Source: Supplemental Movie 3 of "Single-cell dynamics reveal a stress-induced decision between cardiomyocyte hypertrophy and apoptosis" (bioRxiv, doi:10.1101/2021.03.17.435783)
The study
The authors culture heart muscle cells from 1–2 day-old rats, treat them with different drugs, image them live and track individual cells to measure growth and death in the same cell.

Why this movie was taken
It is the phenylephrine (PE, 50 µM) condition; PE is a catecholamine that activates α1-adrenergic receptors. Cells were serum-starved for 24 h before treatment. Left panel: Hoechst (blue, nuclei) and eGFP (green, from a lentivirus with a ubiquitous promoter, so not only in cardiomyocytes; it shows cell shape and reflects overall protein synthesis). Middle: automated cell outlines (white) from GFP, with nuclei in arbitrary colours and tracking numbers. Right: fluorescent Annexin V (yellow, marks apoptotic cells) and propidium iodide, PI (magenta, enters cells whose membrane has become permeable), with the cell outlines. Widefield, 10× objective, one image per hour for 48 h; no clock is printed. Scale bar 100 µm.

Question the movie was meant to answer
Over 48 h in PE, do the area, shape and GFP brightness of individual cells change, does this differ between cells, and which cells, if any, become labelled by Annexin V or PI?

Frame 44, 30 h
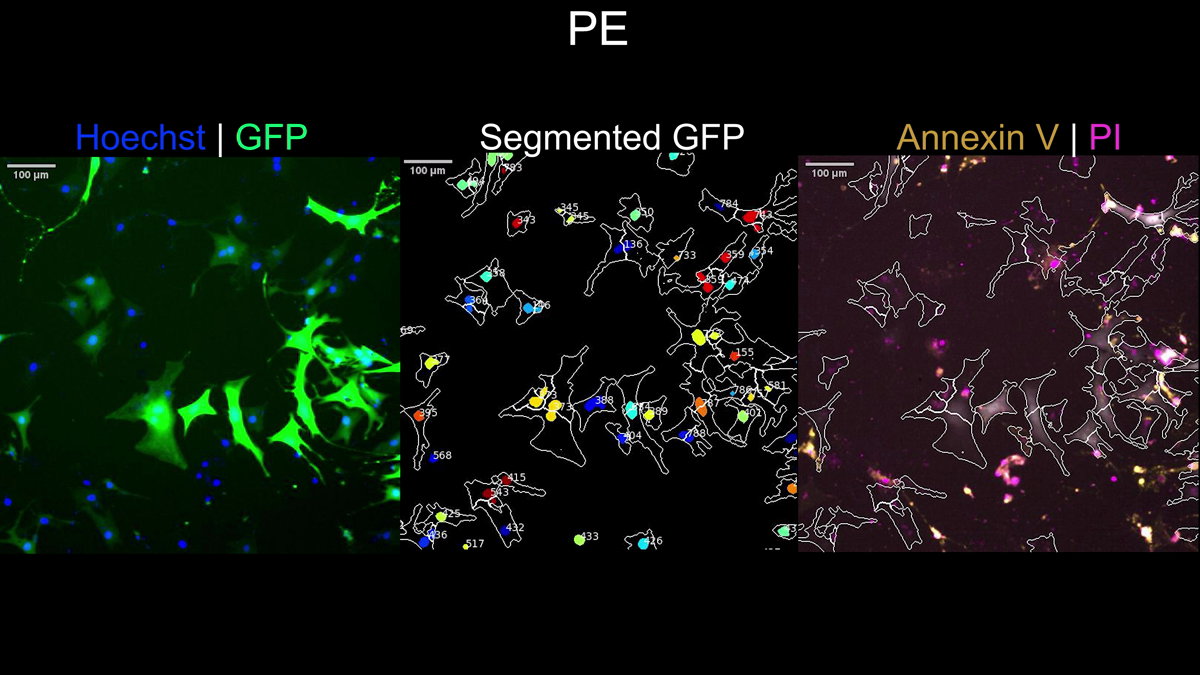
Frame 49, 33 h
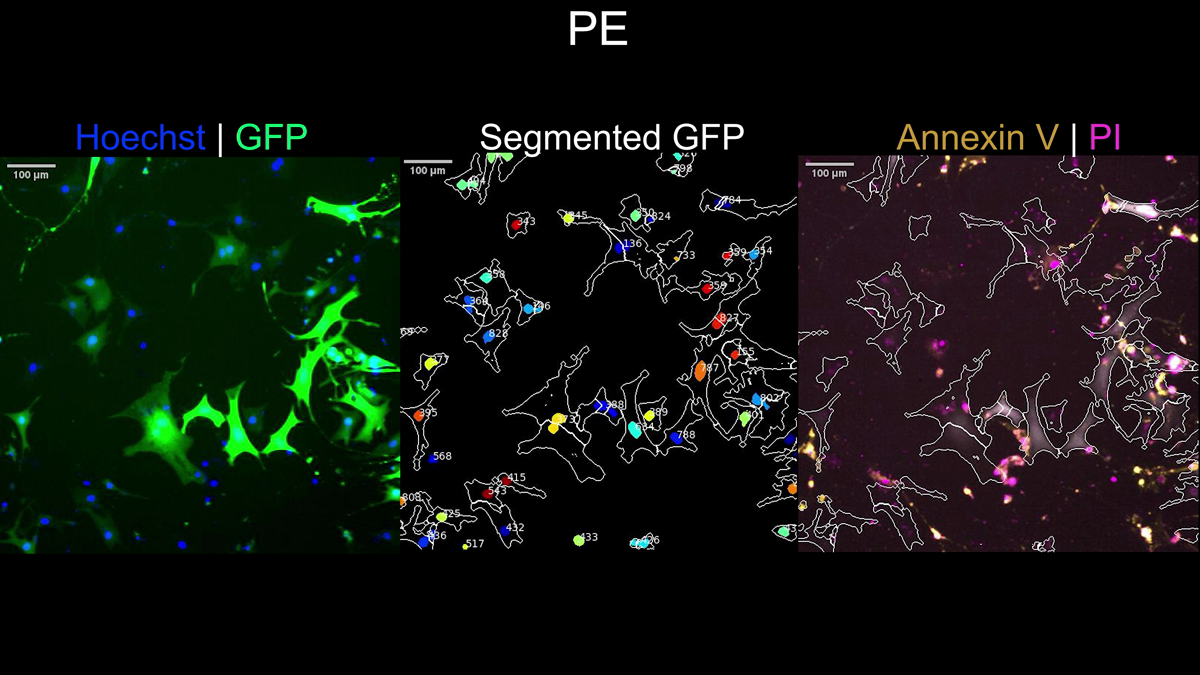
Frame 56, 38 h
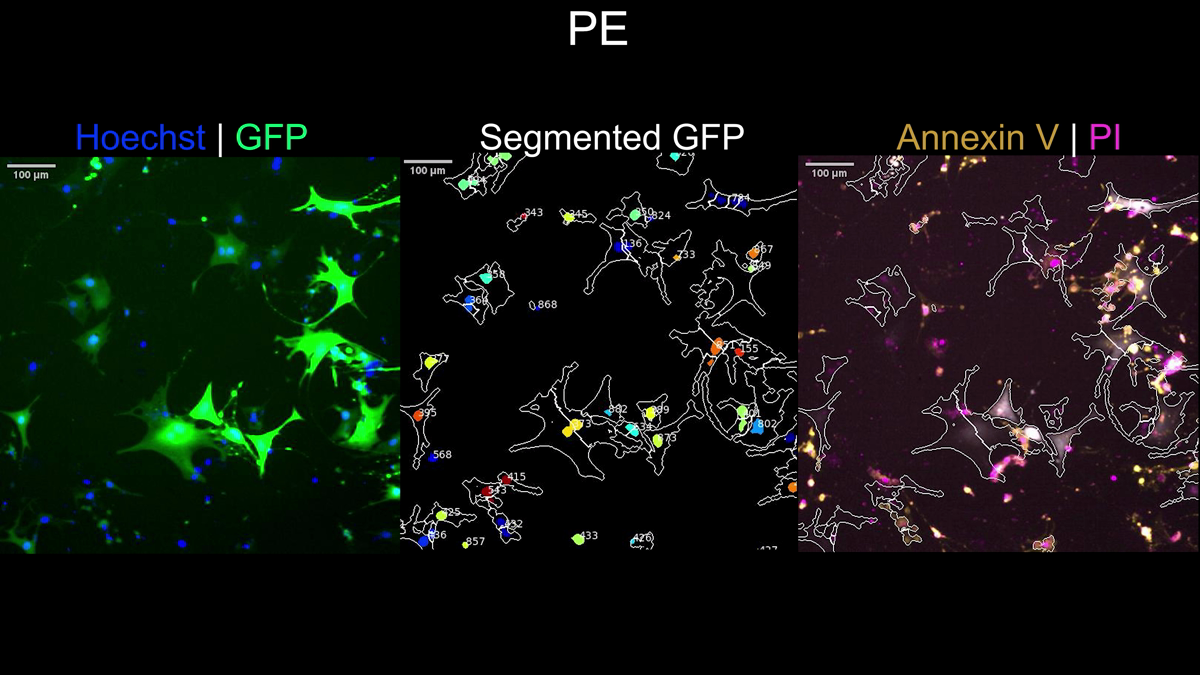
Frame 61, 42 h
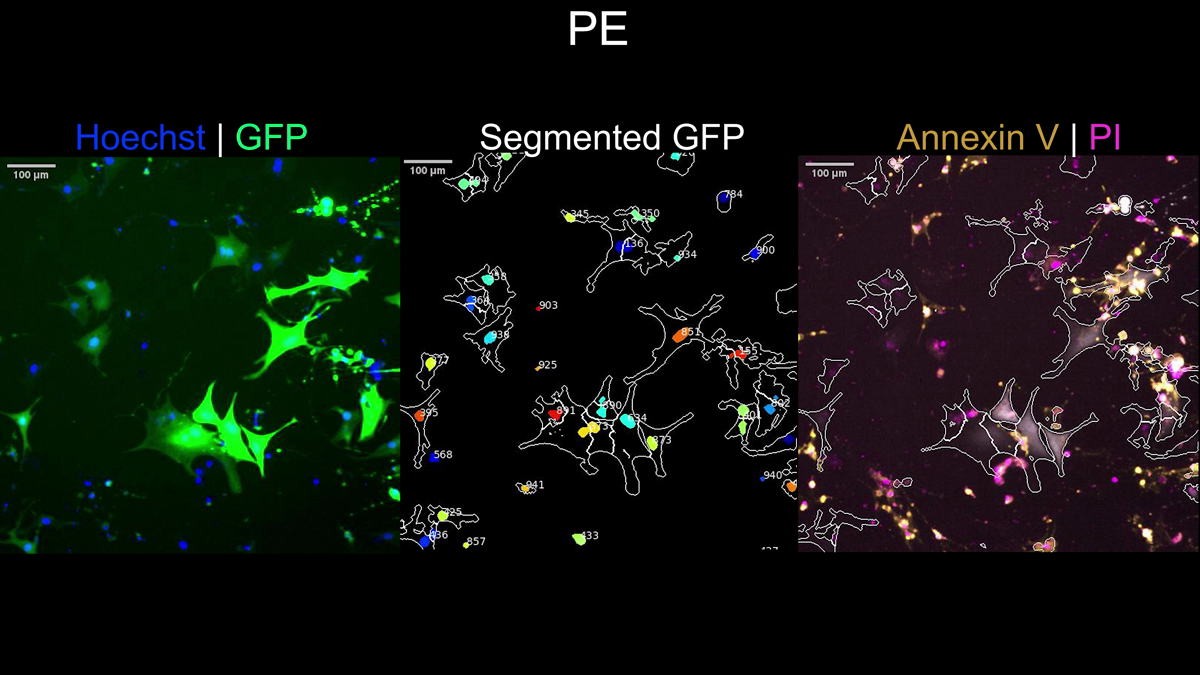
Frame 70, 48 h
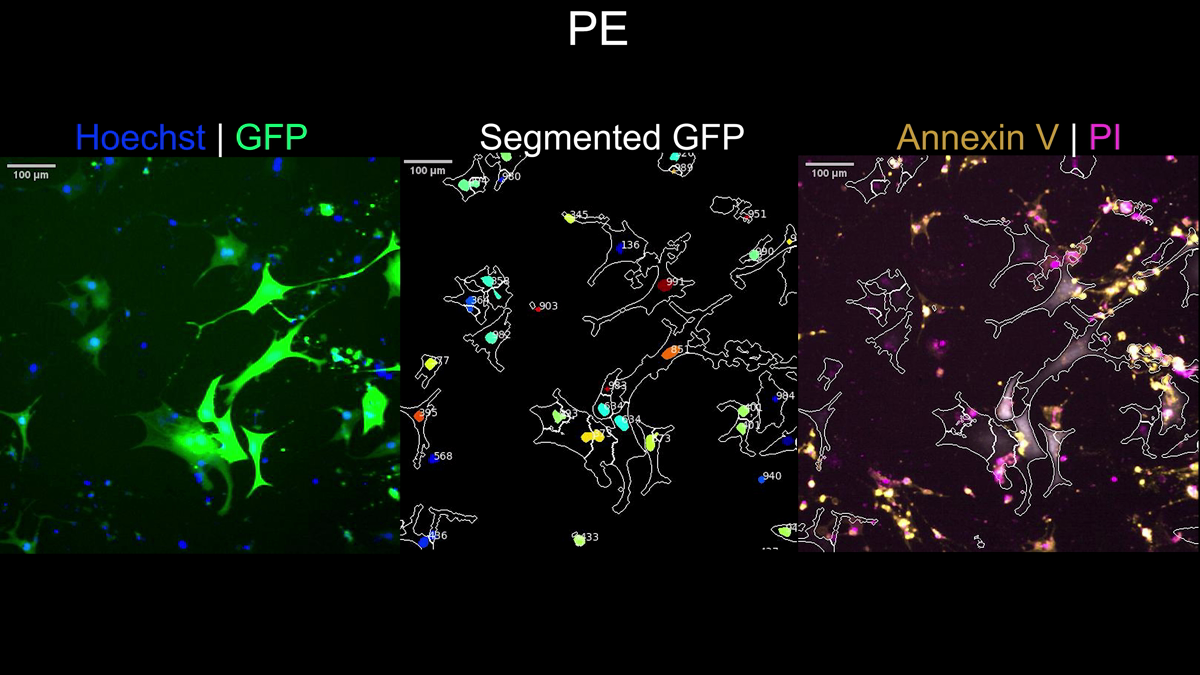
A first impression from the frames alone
A cell rounds amid beaded fibres with apparent death label, then re-spreads. The migrant collapses to a compact, bright body in a web of beads by 38 h, still looks rounded in the frame labelled 40 h by number, and is a broad spindle by 41 h that stays intact to 48 h. Its shape and dye signal would be scored as apoptotic at one time point. Adhesion loss with GFP spillover is likeliest. Reversible phosphatidylserine exposure or recovery from early apoptosis (anastasis) is known in other systems and would be important, as would a failed division: the rounding lasts about as long as mitosis can, and fibres are typical of mitotic rounding.

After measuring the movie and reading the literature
Rounded cell recovers; its death signal looks spurious
One bright cell in a heart-cell culture pulls in to a ball on beaded threads for one to three hours and then spreads again with its single nucleus; its apparent death-dye glow is most likely its own green signal made denser, though the image is too saturated to prove it.

What cannot be tested comes first. The movie has no unclipped Annexin V, PI or GFP and no GFP-only control, so the origin of the glow and the cause of the rounding are inferred. The account rests on one cell.

What is seen is clear. In the phenylephrine movie a bright GFP cell, tracked as 634, draws in from a broad body to a ball among beaded threads, then spreads again and stays to the end. It is round in two distinct hourly images, frames 56 and 57; frame 58, read as 40 h by the first reader, repeats 57.

While round, the cell is saturated white in the dye panel; one image before and after, it is the usual grey of bright GFP cells. Rounding puts the same protein over fewer pixels in widefield. Summed red excess is 62.8k when spread, at least 42.9k and 60.9k when round, and 84.7k when spread again. These sums fit redistribution but do not prove it, since the round values are clipped and the masks differ. One DMSO cell, unclipped at frames 56-57, brightens from 119 to 169 as its area falls from 119 to 90 pixels, while its sum stays at 13.6k and 13.3k. The beads of cell 634 are tinted but have no yellow excess over background (-8 against -8), whereas debris chosen for its yellow colour gives +24 to +25. A small Annexin rise could still hide. Three cells in 100 uM isoproterenol show a milder brightening on contraction and recover; the complete saturated event recurs in none of four other movies.

Failed mitosis remains the main rival. The Hoechst blob shrinks slightly, brightens and turns, and its area times mean rises from about 17.0k to 19.1k, then falls to 15.1k. That rise counts against plain rounding, although threshold, focus or GFP leak may cause it. No second nucleus appears, so division and binucleation are unlikely; slippage is not excluded. In neonatal cardiomyocytes rounding has been linked to complete cytokinesis, but this cell may not be a cardiomyocyte.

A GFP-related label could be optical spillover or a grey GFP layer in the rendering. The paper's PE figure shows no GFP cell bodies in its PI panel, which speaks against strong leak into PI. The passages and PE figures read do not report the event, and Annexin scoring uses a trained map, so miscounting is not shown.

Recovery after phosphatidylserine exposure is already reported in neonatal rat cardiomyocytes. The first reader's preferred reading, adhesion loss with a spurious label, is the best supported.

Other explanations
(1) Mitotic entry without division (slippage), about 25%. For: threads, 1-3 h duration, a smaller and brighter nucleus that turns to a horizontal bar at 57. Blob area x mean Hoechst also rises, about 17.0k (54), 17.4k (56), 19.1k (57), then 15.1k (59); this is not expected of simple rounding, though threshold, focus and GFP leak may cause it. Against: one nucleus of similar area before and after. Chromosomes are unresolved, so it is untested. (2) Normal division or binucleation, under 2%: no second nucleus; neighbours already existed. (3) Reversible phosphatidylserine exposure or anastasis, about 5%: no yellow excess on beads, no fragmentation seen; a modest rise inside the clipped body is untested. (4) True PI entry through a lost membrane, about 1%: GFP is kept and the signal is gone at the next image; PI inside the clipped body cannot be read separately. (5) Focus jump or duplicate frame: rejected, neighbours unchanged and two distinct images.

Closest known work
Nearest paper opened: PMC6170572 (keyword passages), a review stating that anastasis after phosphatidylserine exposure was seen in neonatal rat cardiomyocytes after transient ethanol. Same: cell system and recovery. Different: there a death inducer was given and removed; here there is no separable Annexin evidence. PMC4558647 (opened at keyword passages): neonatal cardiomyocytes binucleate while spread and round when completing cytokinesis; here a cell of unknown type rounds and keeps one nucleus. Abstracts in search only, not opened: PMC10165398 (interphase rounding on partial adhesion loss with retraction fibres) and PMC7614879 (mitotic rounding and re-spreading); PMC5310529 (anastasis expression), checks. What is left as new: one example in PE, no new mechanism.

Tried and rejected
GFP-to-dye regression: limited because GFP clips at 255; dim cells rise only from 42/23/32 to 59/39/47. Colour test for grey overlay versus Annexin+PI mixing: inconclusive, the GFP-negative set gave a similar ratio in balanced pixels. White-blob detector: the target was not among the 14 of 21 main-movie hits printed, so its silence elsewhere counts for little. GFP-compaction detector: recovered the target (1 of 7 main-movie hits; other hits that I viewed were narrowing or moving cells) and was used for the repeats. Middle-panel nuclear masks at 56-57 are too small because labels cover them; Hoechst blobs were used instead. The ISO cells were judged by eye, with no sum test.

